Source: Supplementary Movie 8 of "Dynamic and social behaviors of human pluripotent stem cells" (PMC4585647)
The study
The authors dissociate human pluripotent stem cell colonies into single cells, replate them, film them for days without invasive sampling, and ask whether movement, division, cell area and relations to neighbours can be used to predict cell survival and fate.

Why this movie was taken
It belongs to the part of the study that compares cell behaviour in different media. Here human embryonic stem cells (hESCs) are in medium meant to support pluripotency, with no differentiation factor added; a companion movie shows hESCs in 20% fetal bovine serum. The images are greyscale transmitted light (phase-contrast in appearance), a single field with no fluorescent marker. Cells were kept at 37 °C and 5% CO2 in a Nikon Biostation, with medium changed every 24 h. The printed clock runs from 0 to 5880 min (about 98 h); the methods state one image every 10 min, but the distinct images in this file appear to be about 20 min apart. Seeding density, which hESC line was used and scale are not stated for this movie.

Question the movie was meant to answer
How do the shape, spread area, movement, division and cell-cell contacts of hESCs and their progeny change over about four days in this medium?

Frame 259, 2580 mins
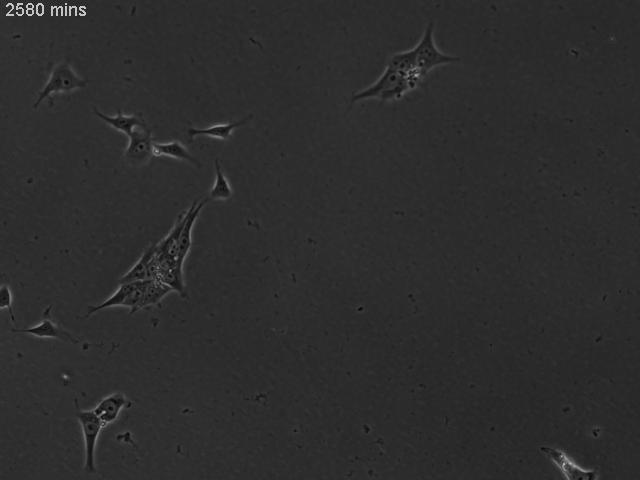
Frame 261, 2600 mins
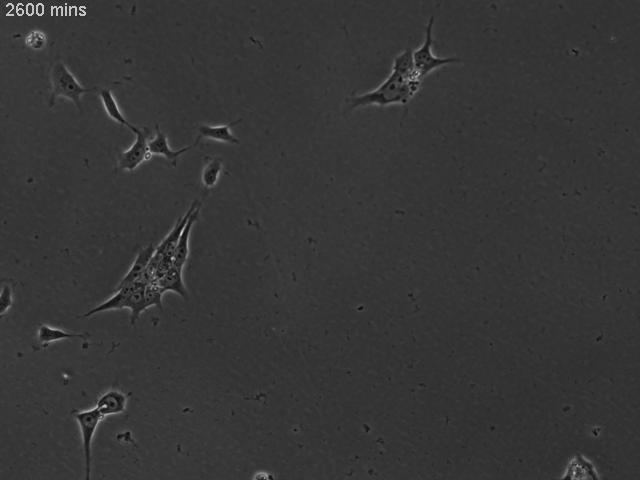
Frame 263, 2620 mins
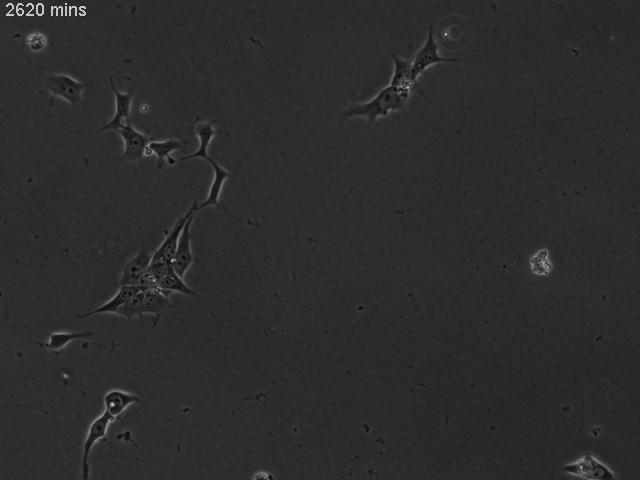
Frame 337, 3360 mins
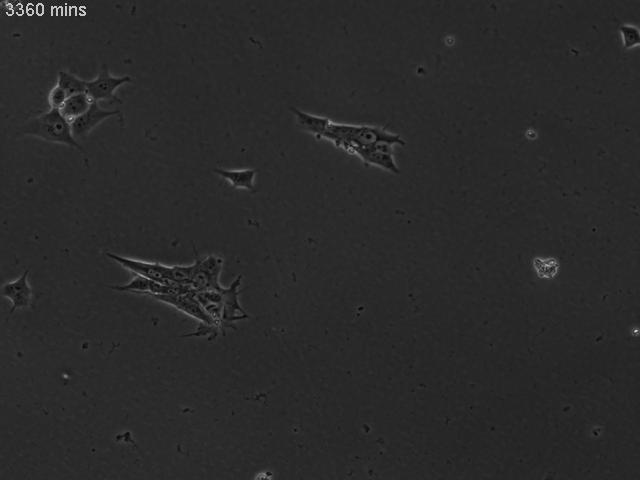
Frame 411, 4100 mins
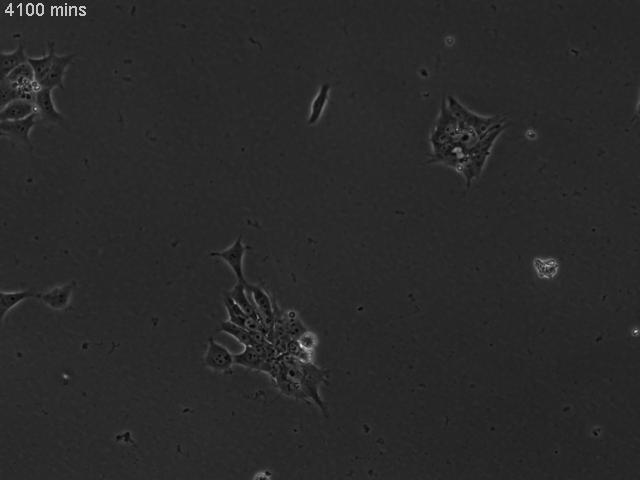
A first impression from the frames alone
Three generations of one lineage touch the same colony and none is retained. Seen: the bridging cell touches the island from 2450 min and lets go by about 2720. One of its daughters holds a stalk to the island from about 3780 and is free by 4270. The presumed next generation touches the merged colony near 5440-5540 and has lost that touch by about 5620. Over the same period the colony keeps most of its own cells and fuses with a large group. Relatives are not always excluded: one sister from the 1420-1440 births joined the island by 1600. Inference: a heritable low-adhesion or high-motility state, such as altered cadherin level or early differentiation, may be passing through the lineage. Failure could instead be normal for single cells facing a contractile margin. This is one lineage, and tracking in its last generation is presumptive.

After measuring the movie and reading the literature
Drifting stem cells leave, then probably join
In one movie, one cell in each of three successive generations of a human stem-cell family touched a growing colony and let go (3 of 3), but a clump that is probably the same family joined the colony in the last images, which are spaced hours apart despite the printed clock.

The test that would decide this finding, whether retention clusters by lineage across many fields, was not run, and no marker exists for the tracked cells. What follows is one family in one field.

One cell in each of three successive generations touches the colony and is free again: 3 of 3 by frame 565. The bridging cell is joined at 247-257 and 263-267. Its lower daughter is joined in 12 of 12 sampled frames from 387 to 425, over six hours, then is 17-35 px away. Both daughters divide near frame 500, and one of a trio of their progeny touches at 543-553. The mask misses hair-thin threads, so release times are good to a few frames, and its neck widths saturate, so I claim contact but not broad contact. The same measure follows a cell that is kept.

'None is retained' does not survive the rest of the movie. The trio becomes a clump of about six that touches the colony at 585 and is joined at 586-590. Identity is about 75% likely, not shown: the clump's gap to the colony jumps between images and a single cell attaches to it. The reason is an unmarked break in time. Growth per image rises about 40-fold after 577 without stage movement, and the paper labels this field 135 h while the clock ends near 98 h.

An inherited failure to stay is therefore not supported. The bridging cell's sister attaches to another group, the trio holds together, and one cell attached to the colony also sheds a single daughter. Ordinary reversible contact at a moving edge fits best, at about 60%; the mechanism is untested.

Evidence against my reading should be stated. In the probable sister branch 2 of 2 cells that touched were kept. The paper labels one of two sister trees as differentiating, and dim cells lie beside the colony at 135 h. Yet that tree stops dividing near 61 h, whereas this branch divides near 83 h. In Movie 3a, 1 of 1 small group was kept; two other movies were seen too sparsely to count.

The source already describes colony-fusing and non-joining cells and ties them to E-cadherin. PMC4110749 covers contact and survival in hESC lineages. What is left is an anecdote, and a warning that Movie 8's clock is unreliable after 5760 min.

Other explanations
1. Inherited low adhesion, high motility or early differentiation (about 25%). For: 3 of 3 versus 2 of 2; Fig. S5c labels one of two sister trees spontaneously differentiating; at 135 h scattered cells and a tail at the colony's lower left are dimmer red. Against: sister attachment, trio cohesion, probable late joining. The stain is unnamed and no tracked cell is marked. The differentiating tree shows no division after about 61 h, whereas this branch divides at about 83 h, so it is not a clean match.
2. Colony pulls away instead of the cell letting go. Plausible in generation 2, where the colony moves down and right; not measured, and it could be part of the best explanation.
3. Tracking mix-up (about 10% for frames 241-565; about 25% for the late clump). Stage jump at 259-263 and sparse images after 577. The link from founder to both branches relies between frames 83 and 133 only on the supplied overview sheets, so 'sister branch' is probable, not shown.
4. Halo or mask error. It can move contact ends by a few frames and overstate neck width; gaps of 17-35 px after release make it an unlikely cause of the episodes.

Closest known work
PMC4585647 (source; opened): same field; already sorts cells into joining and non-joining and claims fate differs between sister lineages. Not in it: repeated contact and release by one branch.
PMC4110749 (opened, passages only): nearest independent paper. Lineage trees of normal and adapted hESCs; contact raises survival and division, motility helps cells meet. The passages read give no measure of retention after contact by lineage.
Search-result openings only, not opened: PMC5428844 (single and paired hESCs move as a random walk), PMC13684475 (clonal memory in hESC fate), PMC4585749 (colony-edge mechanics and differentiation), PMC5428320 (E-cadherin block detaches deviating hiPSCs).
Left as new: one anecdote of 3 released contacts in one branch.

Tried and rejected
- My first reading that generation 2 had a broad junction: withdrawn; the neck metric saturates and the images show a stalk.
- My first wording that the positive control was unrelated: withdrawn; it is probably in the sister branch.
- Leaving as exclusive to this lineage: rejected by 1 counter-case.
- Printed clock valid to the end: rejected.
- Late change as a stage move: rejected by one debris window. Whole-frame correlation over 561-581 gave 34 x -21 px, which I attribute to the growing colony.
- Not run: lineage statistics in other fields, speed, edge displacement.

